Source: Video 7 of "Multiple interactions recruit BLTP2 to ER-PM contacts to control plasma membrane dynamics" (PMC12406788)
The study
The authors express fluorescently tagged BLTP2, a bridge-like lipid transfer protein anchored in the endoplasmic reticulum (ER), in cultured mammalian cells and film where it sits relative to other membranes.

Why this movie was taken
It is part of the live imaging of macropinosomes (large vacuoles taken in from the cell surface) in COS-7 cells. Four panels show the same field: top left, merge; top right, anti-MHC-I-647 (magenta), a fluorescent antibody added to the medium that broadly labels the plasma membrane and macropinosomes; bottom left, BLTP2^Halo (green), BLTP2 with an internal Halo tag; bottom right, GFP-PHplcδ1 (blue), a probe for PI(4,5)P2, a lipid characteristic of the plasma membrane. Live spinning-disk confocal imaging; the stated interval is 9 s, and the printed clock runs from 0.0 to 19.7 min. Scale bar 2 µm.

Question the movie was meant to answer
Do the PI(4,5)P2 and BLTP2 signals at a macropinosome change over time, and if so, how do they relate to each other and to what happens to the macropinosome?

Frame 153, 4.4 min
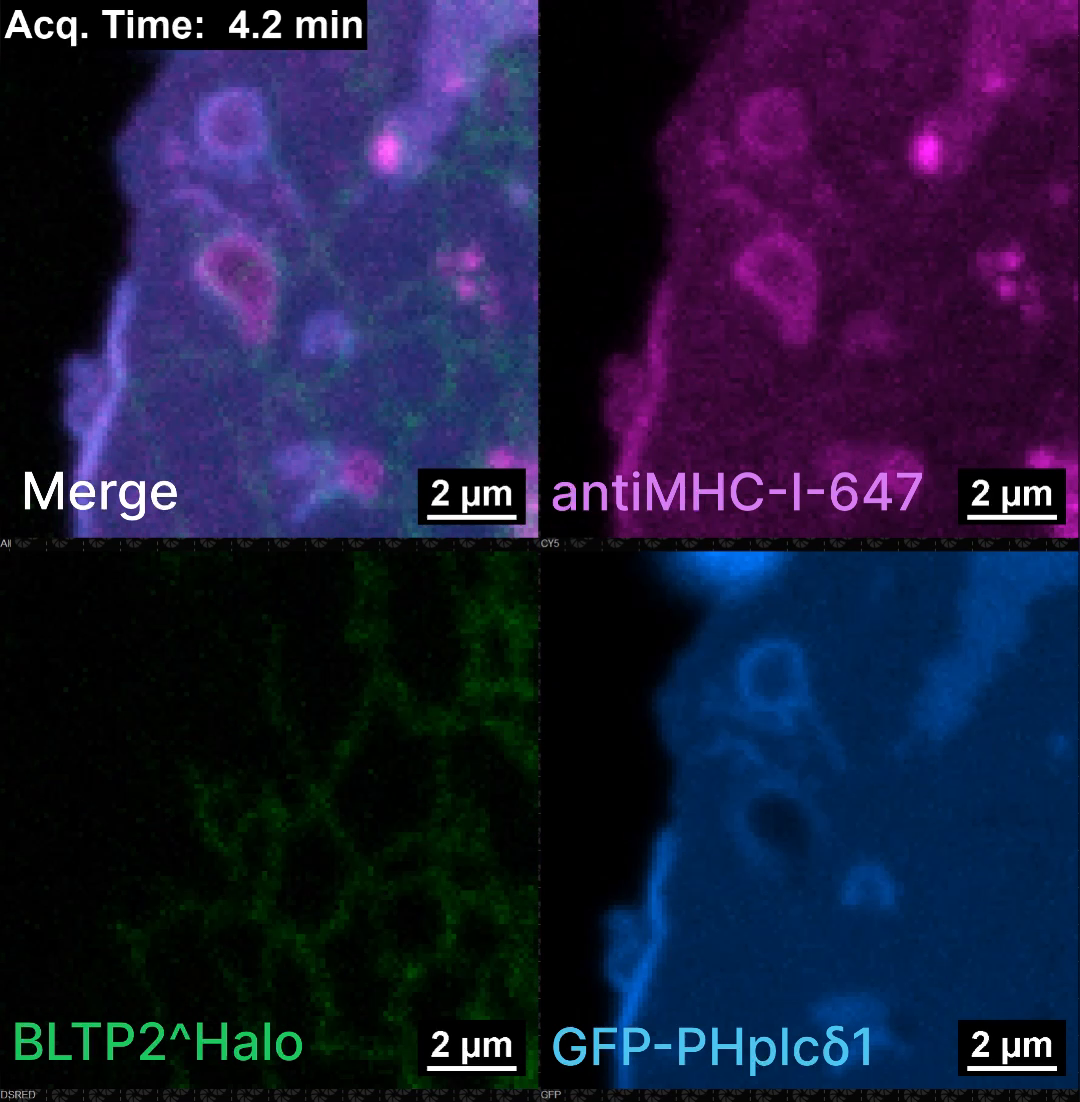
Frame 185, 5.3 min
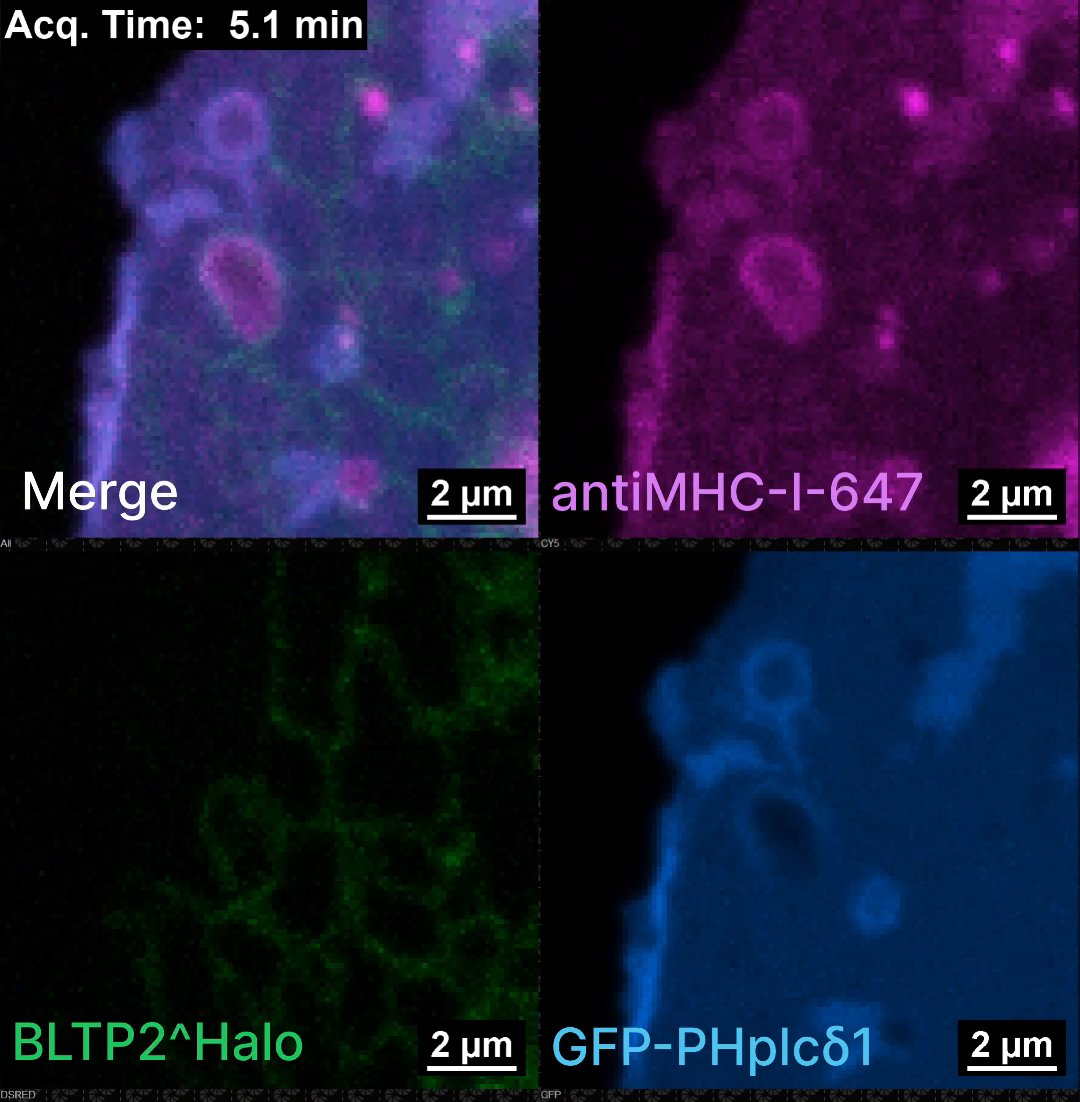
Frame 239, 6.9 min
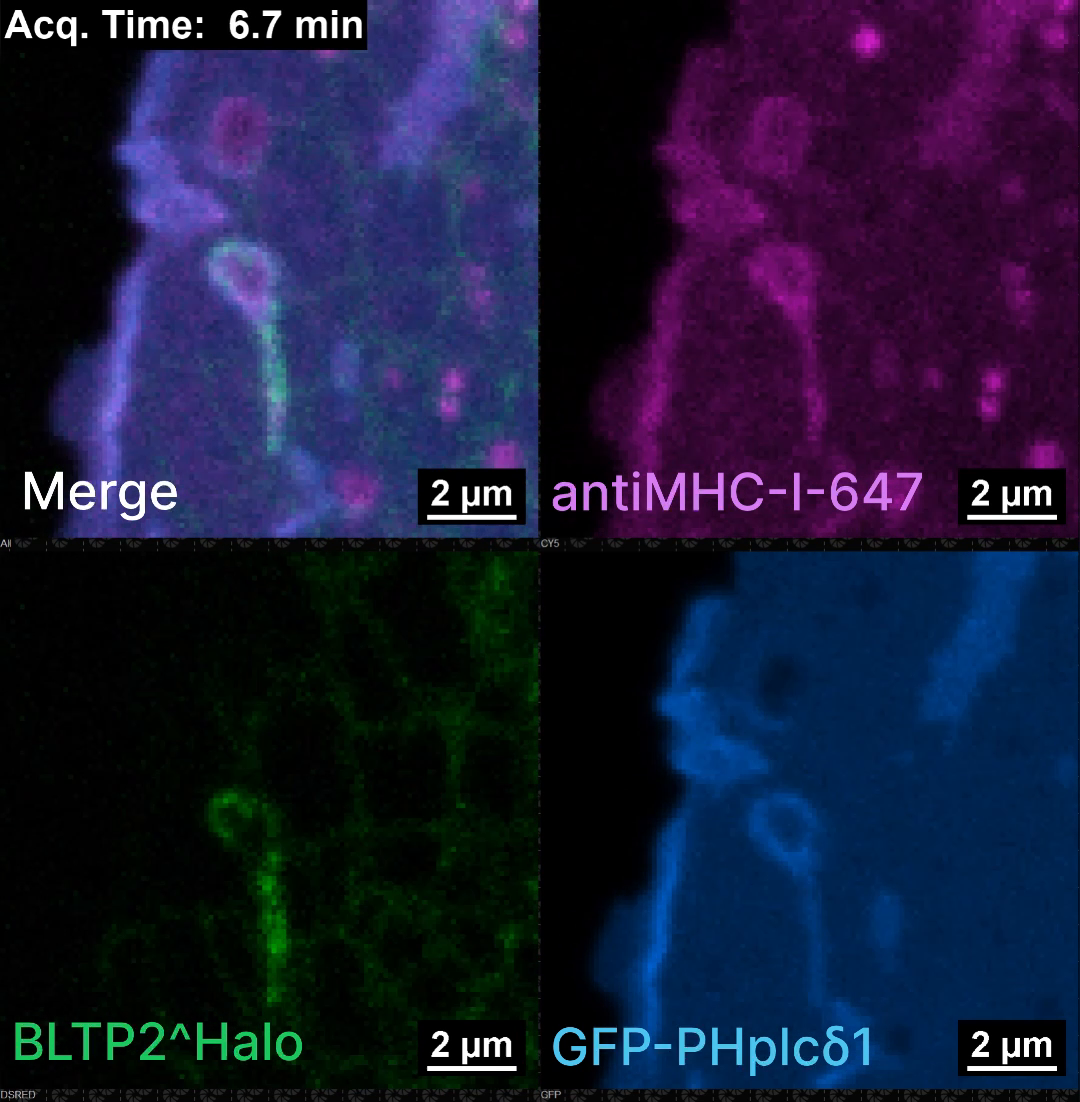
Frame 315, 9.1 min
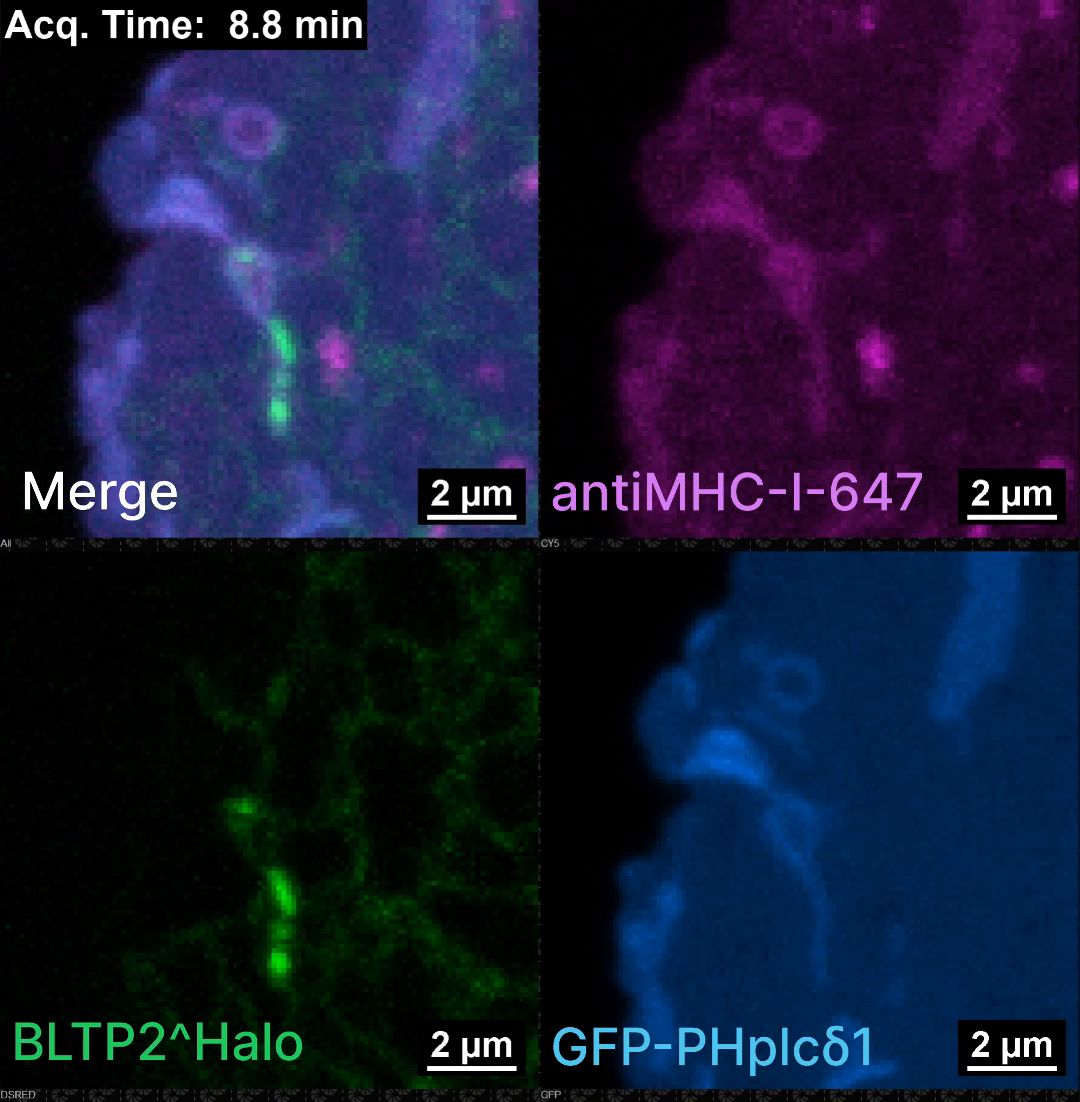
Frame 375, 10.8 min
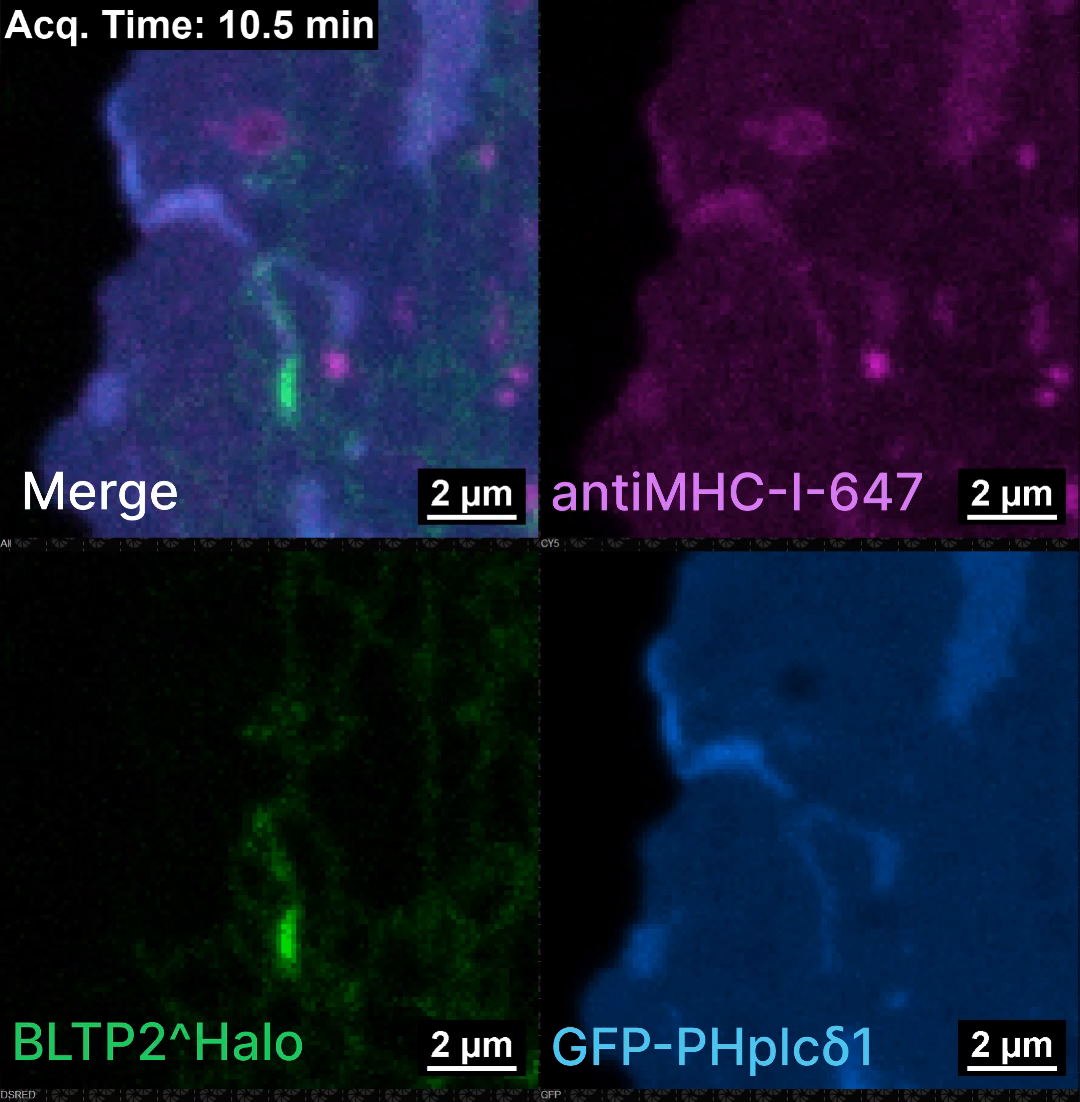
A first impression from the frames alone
One macropinosome loses PI(4,5)P2, regains it while partly deflating, then loses it again and survives without a BLTP2 coat. Seen: PHplcδ1 leaves the anti-MHC-I ring (about 5.1-6.1 min, printed clock), returns around the whole contour by 8.4 min at lower brightness as the MHC-I ring shrinks, then fades again by about 10.4 min. The vacuole stays round, MHC-I-positive and uncoated to the end. Known: macropinosome PI(4,5)P2 loss is usually treated as one-way. Inference: a transient, kiss-and-run-like opening could let in surface lipid and release some fluid before resealing. PI(4,5)P2 identity would then be reversible more than once. It also serves as an internal control, because lipid return with partial deflation does not bring a BLTP2 coat. Alternatives are local PIP5-kinase activity with separate osmotic shrinkage, or a change in the optical section.

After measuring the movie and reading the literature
A vacuole briefly regains surface lipid and survives
In one film, one drinking vacuole near the cell edge lost a cell-surface lipid, regained it all round within about 20 seconds while shrinking, lost it again two minutes later and survived; a brief reopening to the outside would explain this but was not tested, and the paper's supplement already shows a similar event in drug-treated cells labelled "Kiss and Run?".

Whether this vacuole ever opened to the outside is untested: the movie has no surface dye, lumenal marker, visible neck or z-stack, and these cannot be recovered from it. What follows rests on one vacuole of two followed in one cell.

A macropinosome that seals off normally loses PI(4,5)P2. The paper describes a subset that regain it on fusing back with the plasma membrane, gather BLTP2 contacts, shrink into tubules and vanish. Video 7's lower vacuole does this; the upper did something else.

I reduced the file to 128 real acquisitions and followed the anti-MHC-I ring. PHplcδ1 on it fell from about 90 units to zero between 4.8 and 6.1 min and stayed there for two minutes. It rose from -5 to 37 to 53 in consecutive acquisitions at 8.2-8.5 min, on every side, held for about a minute and was gone by 10.5 min. The MHC-I ring, cytosol and a neighbouring membrane patch stayed steady, so focus, bleaching and scaling do not explain it. The vacuole stayed round to the end.

Several measurements cut against the first reading. Shrinkage began about a minute before the lipid returned, steepened with it and then stopped. The regained lipid reached only about half its first level. Ring-mean BLTP2 did not step (about 7.5 before, 7.4 after), whereas the lower vacuole gained BLTP2 within about 30 s. Yet the brightest spot near the upper ring rose slightly within the ER range, and an ER-level wrap appeared at 12.5-16 min. Sparse ER at the margin could explain the missing coat, so it is a weak internal control.

The speed and completeness of the return favour brief continuity with the surface. In Video 8 a similar return comes with plasma-membrane dye, but that vacuole then collapses. In BLTP2-knockout cells only some PI(4,5)P2-positive vacuoles take up dye, so the lipid alone is not proof. A PIP5-kinase burst with separate osmotic shrinkage, or fusion with a lipid-rich neighbour, remain possible. I put reconnection at about 60%. None of the four other movies opened repeats the cycle; two could have shown it.

The idea is not new to the authors. Fig. S5F, in HRas G12V cells given a VPS34 inhibitor, shows a vacuole that regains PI(4,5)P2, shrinks, loses it and survives, headed "Kiss and Run?" but not discussed. Fig. 7B includes our vacuole, unmarked. My searches found no other report, but key recycling papers were unavailable. This is one better-sampled case, without a stated drug, of something the paper already hints at.

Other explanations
1. Fusion with another PI(4,5)P2-positive compartment (unsealed cup, or the PH-positive arc beside it), about 15%. For: such membranes are adjacent and a small MHC-I spot sits beside it at about 8 min. Against: fusion should add area or volume, yet it shrank. Not excluded.
2. Local PIP5-kinase burst with separate osmotic shrinkage, about 17%. For: shrinkage precedes the return, osmotic macropinosome shrinkage is known (PMC9630563), no BLTP2 step. Against: whole-contour return in 9-18 s in step with the fastest shrinkage, which then stops. Not excluded.
3. Optical-section change, 3% or less. Against: MHC-I ring contrast and profile persist while PH goes -5 -> 53 -> -6. There is no z-stack for this movie.
4. Never fully sealed, with a neck that closed, opened and closed, about 5%. The movie starts with the vacuole PH-positive, so original sealing is not seen; a variant of the main reading.
Bleaching, display scaling and splicing: excluded by steady cytosol and PM-patch PH and the non-monotonic course.

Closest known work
Nearest, opened: PMC12406788 (source), Fig. S5F. Same: PI(4,5)P2 return, shrinkage, loss, survival of the vacuole. Different: HRas G12V plus SAR405, PI3P-positive start, 1.5-min stills, some bright BLTP2 segments beside it, later full fusion. Left as new: one measured event at 9 s sampling without the stated drug or HRas G12V, with no step in ring-mean BLTP2 and survival to the end of the movie.
PMC11839039 (preprint, opened by keyword): same SAR405 statement; "kiss" not found in text.
PMC8590015 (Phafin2, opened by keyword): two-phase effector recruitment on nascent macropinosomes; passages read do not report PI(4,5)P2 return.
PMC9630563 (review, opened by keyword): osmotic macropinosome shrinkage; supports rival 2.
PMC2726762 (abstract only): Rab21 arrives after PI(4,5)P2 falls.
PMC8203412 (abstract only): Rab10 tubules from premacropinosomes that fail to close.
Spangenberg et al. 2021 and Liu et al. 2020 on macropinosome recycling, cited by the source, were not found and not read; they could contain the same event.

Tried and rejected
- Focus, bleaching, scaling and repeated frames as causes: rejected.
- MHC-I exchange as a test of PM continuity: uninformative; ring contrast is flat while PM patch MHC-I falls 133 -> 74.
- Locating the fusion site from first octants: confounded by the PH arc.
- Link between the upper's first loss and the lower's regain (5.3-5.6 min): n = 1, no evidence.
- "Shrinkage caused by opening": weakened, it began about 1 min earlier.
- "No BLTP2 coat to the end" and "internal control": narrowed; annulus maximum rises slightly and an ER-level wrap appears at 12.5-16 min.
- Repetition in other movies: 0 of 4 opened, 2 able to show it.

